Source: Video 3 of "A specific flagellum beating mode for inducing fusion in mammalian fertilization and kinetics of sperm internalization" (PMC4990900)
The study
The authors pair one capacitated, acrosome-reacted mouse sperm with one metaphase II oocyte whose zona pellucida has been removed, and film the meeting of the two cells live. They ask how the sperm behaves on the oocyte membrane and how this relates to whether and when the gametes fuse.

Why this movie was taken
It is one of several examples of sperm on oocytes, which the authors sorted into groups by flagellum movement. The sperm comes from Acr-EGFP mice (C57Bl6 background) and was chosen for lacking acrosomal EGFP, then released by micropipette near a wild-type C57Bl6 oocyte in a drop of M2 medium. Oocytes were preloaded with Hoechst 33342 to report dye transfer to sperm DNA, but this movie is greyscale bright field, so no fluorescence is seen. Single panel, side view of the sperm on the oocyte, apparently in the dish rather than the microfluidic chip; 40x oil objective. No clock or scale bar is printed, and the frame interval is not stated. Many frames are duplicates.

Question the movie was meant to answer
How do the flagellum and head of a sperm move while it is in contact with the oocyte membrane?

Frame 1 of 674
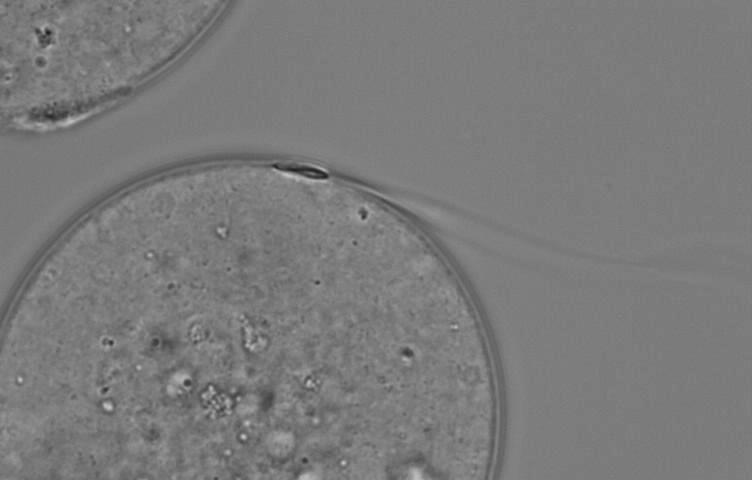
The sperm has already reached the egg and lies with its head flat against the plasma membrane, the step just before gamete fusion can occur. The oocyte is arrested in metaphase II and has been stripped of its zona pellucida, so the sperm meets the membrane directly. The sperm has shed its acrosome. From other work, this exposes IZUMO1, which binds JUNO on the oocyte, while oocyte CD9, enriched on microvilli, supports fusion; fusion normally begins near the equatorial segment of the head. Behind the head, axonemal dyneins bend the flagellum, and the movie asks how that beating moves a head held by the membrane.

Here the head appears as a thin, dark sliver, so we see it nearly edge-on, lying tangent to the oocyte's curve rather than tip-first. The flagellum follows the oocyte surface briefly, then leaves it and extends into the medium. Its faint, doubled outline probably reflects beating during the exposure or a tail out of focus; one frame cannot separate these. The oocyte's contour remains smooth, with no obvious bulge around the head. Contact is therefore clear, but bright field cannot show whether the membranes are merely adhering or have begun to fuse.

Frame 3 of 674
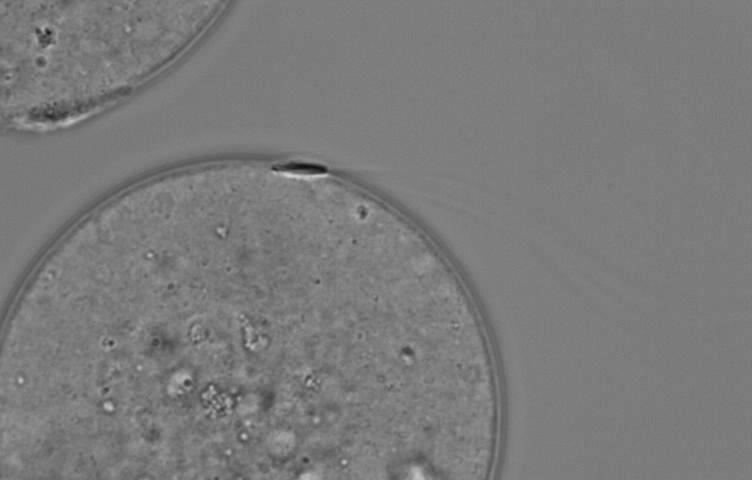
The flagellum is beating, and its base rocks the membrane-held head. Between these frames the proximal flagellum swings off the oocyte surface: where it had followed the membrane before leaving, it now projects almost straight into the medium, and the faint distal part arcs back down. The head tilts with it by several degrees. Its rear lifts while its front dips slightly toward the oocyte, with almost no sliding along the membrane.

This see-saw suggests that dynein-driven bending at the neck applies torque to a head pivoting near its middle. The pivot may be adhesion around the equatorial region, but the contact molecules cannot be seen. The head also changes from an outlined sliver to a more uniformly dark one, so it may have rolled slightly, though a focus change could look similar. The changed tail path supports beating as the cause of the earlier doubled outline. The oocyte's contour hardly responds, and nothing here indicates fusion.

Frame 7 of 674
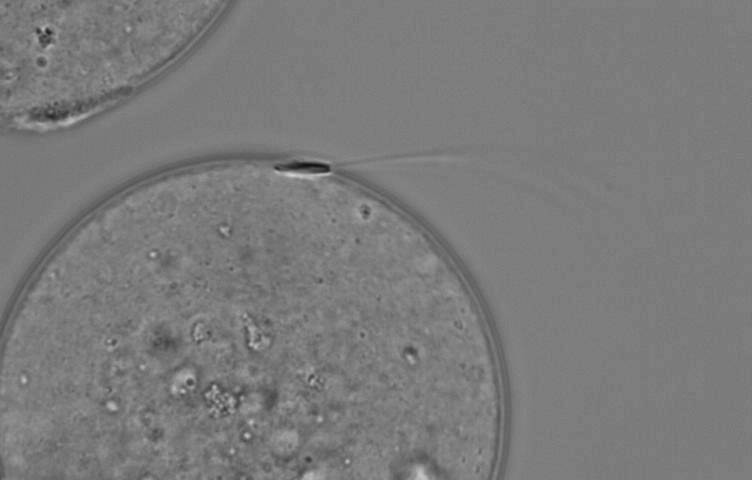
The flagellum continues its beat, and the head follows as a membrane-held lever. The proximal flagellum first swings away from the oocyte, its distal part curving back toward the egg's flank. The head's rear rises while its front dips into the membrane. The proximal flagellum then drops partway back, the distal arc opens out, and the head returns almost to level. This reversal strengthens the see-saw reading: dynein-driven bends probably load the adhesion alternately at front and rear. The proximal shaft is sharpest at greatest lift, perhaps because it slows there or comes into the focal plane.

The head keeps its place on the membrane. Head and oocyte inclusions shift together slightly toward the tail side while the neighbouring oocyte stays still, so sperm and egg move as a coupled pair. Flagellar force may be nudging the egg, although drift in the drop could do the same. The head is not visibly sinking in, so there is still no evidence of fusion.

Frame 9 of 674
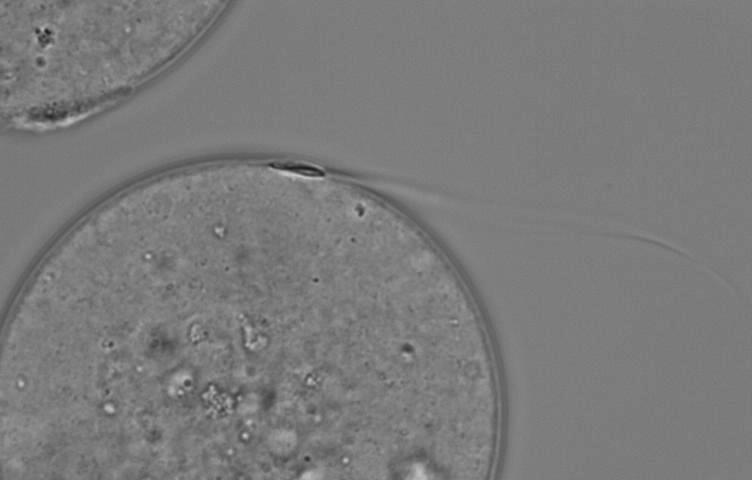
The flagellum makes the opposite stroke, driving its base toward the oocyte and tipping the head the other way. The proximal tail now slopes down close above the membrane and enters the medium farther along the egg's flank. The distal tail stretches out and bends away at its end, as expected if a dynein-driven bend is travelling tipward. The head's rear dips while its front lifts, so adhesion is probably loaded from both ends during a beat, strengthening the pivot idea. Its outlined profile returns too, so the earlier uniform darkness may reflect a reversible roll, or focus.

The sperm and oocyte again move together, now slightly in the direction the head points. Inclusions near the sperm shift more than deeper ones, those on the tail-side flank rise and those opposite sink, while the neighbouring oocyte barely moves. This resembles a small roll of the egg. Its reversal since the last interval favours flagellar push-and-pull over steady drift, though the shift is tiny. The head shows no visible sinking.

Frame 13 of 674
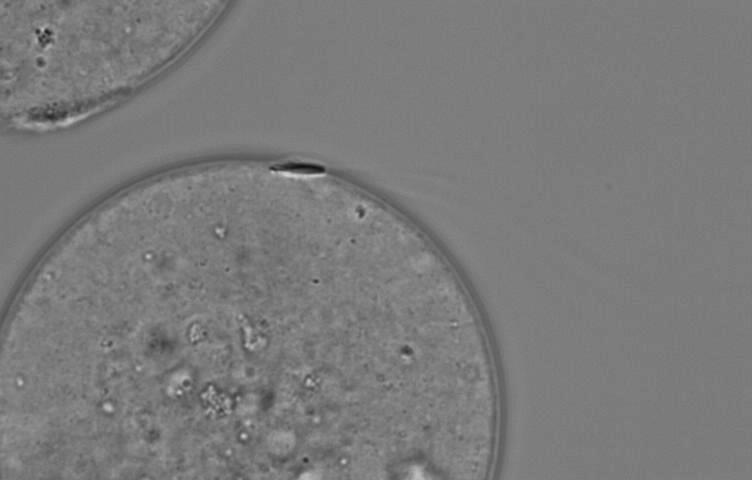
The flagellum completes its stroke toward the oocyte and then recovers, carrying the head through another half-cycle of its rocking. First the proximal tail presses down along the membrane behind the head, while the distal tail changes from bending away at its end to a shallow opposite curve, consistent with a bend passing tipward. The head's rear stays low. The head then levels quickly, and most of the flagellum fades to faint traces, probably because it swings out of the focal plane or moves fast during the exposure.

The head switches from outlined to uniformly dark as it levels. The inclusion lying just behind it sharpens while the tail is low and blurs again as the tail recovers, so the egg beneath the head probably tilts in depth with each stroke. The head's changing contrast therefore cannot be assigned to a roll of the head alone. The egg first shifts a little farther in the direction the head points, then comes back, and its tail-side inclusions finish very slightly lower, while the neighbouring oocyte stays put. The head holds its site on the membrane, and nothing visible indicates fusion.

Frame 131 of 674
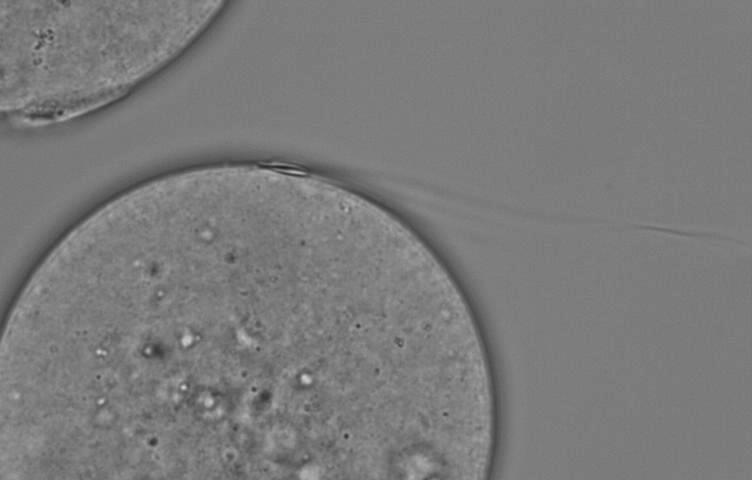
The sperm keeps beating strongly after about a dozen lifts of the tail, and its head still rocks at what appears to be the same adhesion site, through roughly 20° at full swing. The proximal flagellum lifts clear, then drops back toward the egg's flank while its distal part stretches into the medium; the head's rear rises and falls with it. In other mouse studies, arrest of the beat marks fusion (PMC12894720), so continued beating suggests, without proving, that these cells have not fused.

The oocyte keeps answering each beat as it has since the first strokes. As the tail lifts, the whole egg shifts tailward by about 2% of its radius; as it drops, the egg returns, with a turn of about 1° added within each cycle, while the neighbouring oocyte stays almost still. The strokes have also left a net effect: egg and head have both turned about 3° in the direction the head points. The head thus moves with the egg rather than sliding over it, and a slight forward bias in the thrust is a probable cause. Some inclusions sharpen and fade with the beat, suggesting tilt in depth. The focal plane has changed since earlier, so the thinner-looking head is not evidence of sinking.

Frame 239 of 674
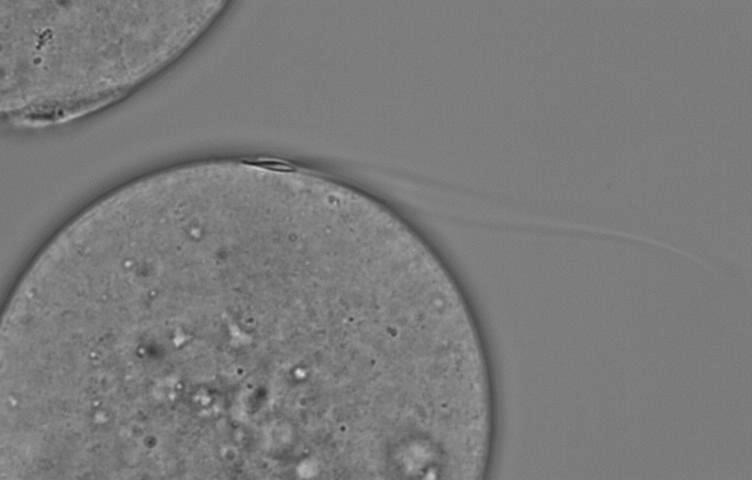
The beat has turned the oocyte about another 2° in the direction the sperm head points, carrying the head with it. Beneath the sperm, inclusions have moved forward together with the head. Those on the tail-side flank have risen and those opposite have sunk, so the egg has turned within the image plane. The whole egg has also shifted the same way, by only about 1.5% of its radius, while its neighbour has stayed put. The turn exceeds the rocking within one beat and persists through a full cycle, so the back-and-forth strokes probably do not cancel and leave a slight forward thrust. Several inclusions have also changed sharpness lastingly, which may mean the egg has turned in depth too, though refocusing could contribute.

The flagellum still swings away from the egg and back at the same rhythm, tilting the head as before. The head keeps nearly the same spacing from nearby inclusions, so adhesion is transmitting the force without resolvable slip. Nothing here shows sinking or a weakening beat that would suggest fusion.

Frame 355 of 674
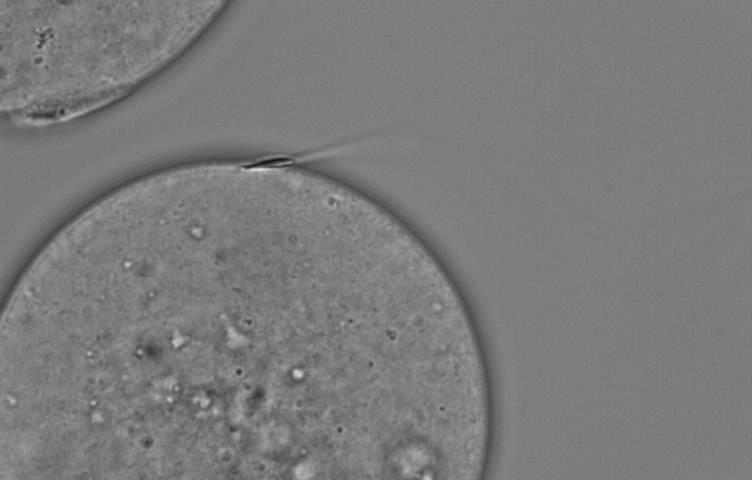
The flagellum is still beating, but its strokes have stopped producing an obvious net roll of the oocyte. At matching points in the beat, the head and the inclusions beneath it are almost where they were. The remaining shifts, with tail-side inclusions slightly lower and opposite ones slightly higher, are about as large as the rocking within a beat. My earlier inference of slight forward thrust therefore should not be read as steady rotation: forward and backward strokes now roughly cancel, perhaps because the beat has changed or contact with the dish resists further turning.

The swing is lopsided. The tail returns to the egg's flank for much of the cycle, with a bend reaching its tip, then flicks away, tipping the head's rear up. During that lift only its base stays sharp, supporting an out-of-plane beat. The head still pivots without resolvable slip or sinking, so adhesion has held through many more cycles, and there is no visible sign of fusion or of the beat stopping.

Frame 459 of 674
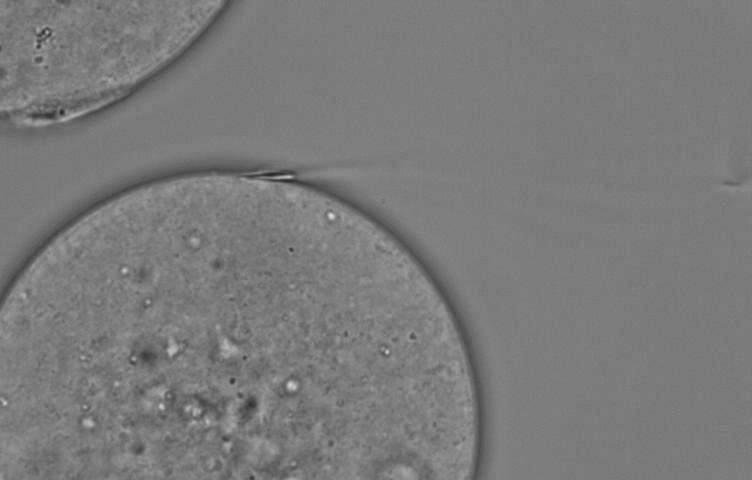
The flagellum breaks its rhythm late in this interval and holds itself bent low against the egg. Until about frame 433 it lifts every 11 frames or so, and the egg creeps slightly forward. From about frame 441 to 455 the proximal tail stays down along the flank while the distal tail curls away from the egg, so the expected lifts do not come. The blurred outlines converge at one point that stays nearly fixed, then runs tipward as beating resumes and the tail lifts by frame 459.

The egg moves throughout this hold. The head's rear is driven in, the whole egg is pushed away from the sperm side by about 6% of its radius while keeping its outline radius, and it turns about 5° tailward, head and inclusions together. Much of this shift remains as the tail lifts. The match in time makes a sustained flagellar bend the probable cause, perhaps a change in dynein control through calcium, although a change in contact with the dish could help. During the hold the head blurs and seems to sit below the egg's rim, and inclusions near it change contrast, probably because the egg tilts in depth. The head lies on the surface again at frame 459, so this is not engulfment, and the returning beat means it is not the lasting arrest that marks fusion in other work (PMC12894720).

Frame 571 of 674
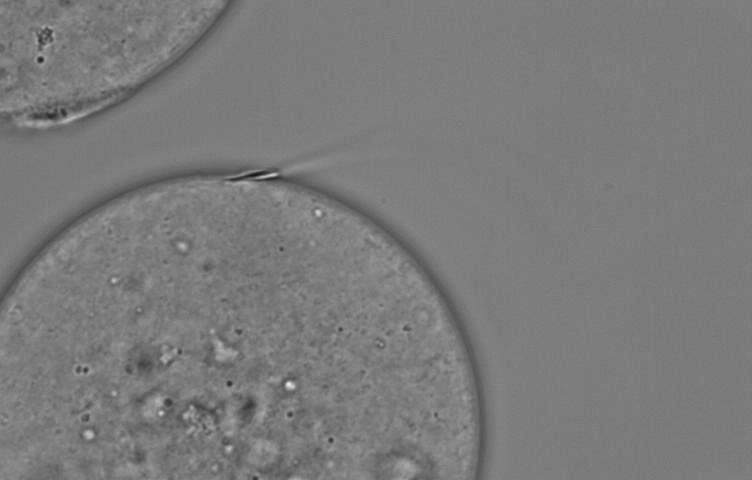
The resumed beat turns the oocyte forward again, by roughly 3–4° in the direction the head points. Inclusions beneath the head move forward, those on the tail-side flank rise and those opposite sink. The head advances with them, so adhesion still transmits force without resolvable slip.

The rhythm stays irregular. Ordinary wide strokes are interrupted by two longer dwells with the tail low, a mild one around frames 475–485 and a strong one around 539–547. In each, the distal flagellum curls away from the egg, the head's rear is driven in and the egg swings back tailward, by about 2° and then 5°. In the stronger dwell the whole egg is displaced by about 7% of its radius with its outline radius unchanged, then recovers within about one cycle as the tail lifts. Repeated pairing of held bend and egg displacement strengthens the idea that the flagellum pushes the egg, and makes a simple drift unlikely.

At the peak of the strong dwell the head blurs and almost disappears at the rim, as the inclusions near it blur too; it is back on the surface with its rear raised by frame 553. That is probably tilt in depth, not engulfment. Beating continues, so nothing visible indicates fusion.

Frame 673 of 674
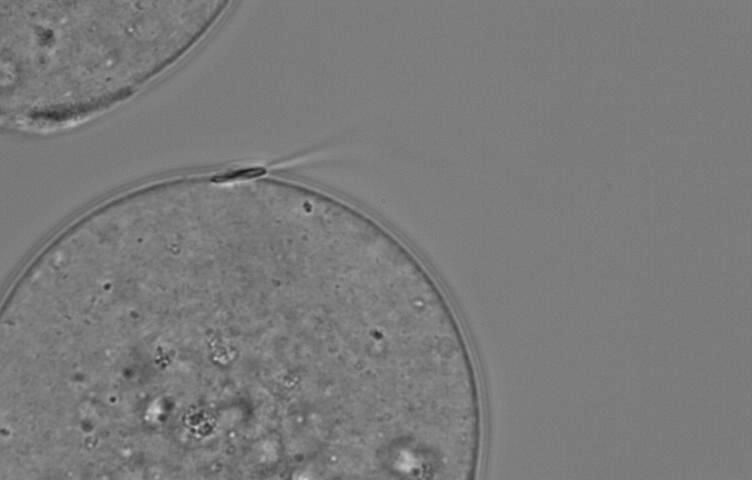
The sperm has turned the oocyte about another 3° in the direction its head points, with its beat still vigorous as the movie ends. The head and the inclusions beneath it have moved forward together, tail-side inclusions have risen and opposite ones have sunk, which supports a modest forward bias in ordinary strokes.

One more prolonged low stroke interrupts them. Around frames 637–645 the proximal flagellum stays near the flank while its distal part curls into a strong hook away from the egg. The whole egg is pushed away from the sperm side by about 5% of its radius and turns about 5° tailward, then recovers as the tail lifts, and the outline keeps its radius. The regular beat returns, with the tail raised and the head's rear lifted in the last frame. Adhesion therefore survives both quick rocking and sustained pushes. In other work, such push-up-like movements against the membrane accompany the gathering of molecules such as CD9 and JUNO at the contact and precede fusion (PMC12894720); those molecules are not visible here.

The head's broader outline accompanies refocusing visible in both oocytes, so it cannot be read as swelling. No engulfment or lasting arrest is visible, so the movie shows adhesion but not the moment of fusion.

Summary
A flagellum, bent by axonemal dyneins, works a membrane-held sperm head as a lever against a zona-free egg. At frame 1 the head already lies along the membrane. From the first strokes (frames 3–13) the tail lifts and falls, the head see-saws on its contact site, and the egg shifts with each beat by about 2% of its radius, so adhesion transmits force throughout. The rhythm is regular to about frame 433, at roughly 11 frames per cycle (file frames; real time unknown). The egg and head creep forward together, reaching about 8° by then. From about frame 441 to 455 the flagellum holds a low bend and misses its lifts; the egg is pushed away by about 6% of its radius and turns back about 5°. Shorter holds recur near frames 480, 545 and 641, each with a tailward swing. Between them the egg turns forward again, so from frame 1 to 673 the egg gains about 11° and the head about 9–10°. Beating resumes after every hold and continues to the end. The clip shows no engulfment or lasting arrest; the authors' caption places this sperm among the vigorous, perpendicular beaters that fertilize, so fusion probably comes later.

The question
The movie answers this well for in-plane motion, incompletely for depth, speed and outcome. The flagellum beats vigorously, dropping to the egg's flank, then lifting into the medium (frames 3, 9, 355, 673), while bends pass tipward (9, 13). The head stays at one membrane site and rocks about it through roughly 20°: its rear rises as the tail lifts and dips as it drops. It does not resolvably slide; slow displacement comes from the egg moving with it (131, 239, 571, 673). In the authors' low-amplitude example (Video 2), which cannot fertilize, the egg moves much less with the beat. Tail segments leaving focus suggest a three-dimensional beat, but head roll remains uncertain because the egg tilts and focus changes. Absolute beat frequency cannot be obtained.

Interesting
1. The head and egg inclusions turn nearly together, within about 2°, so adhesion holds while a single sperm turns an egg. Confidence is high for coupling, moderate for flagellar thrust as the cause of the net turn. Test: track the egg before and after stopping the beat, or with JUNO blocked or CD9-null eggs.

2. From about frame 441 the regular rhythm is broken by held bends with the tail low and its distal part curled away from the egg. The flagellum may briefly change its dynein switching, perhaps through calcium, or the egg may have lost a foothold that paced the stroke. Confidence is high for the holds, low for their cause. Test: hold the egg by pipette while imaging the tail at high speed with a calcium reporter.

3. The deep dips near frames 547 and 643 are whole-egg movements: the outline shifts by about 5–7% of its radius at constant radius and recovers as the tail lifts. The sustained bend probably pushes the egg through the held head, and the head's brief blurring probably reflects tilt in depth. Confidence is high for whole-egg movement, moderate for the cause; small local indentation under the head is not excluded. Test: label the membrane and image it in three dimensions during a held bend.

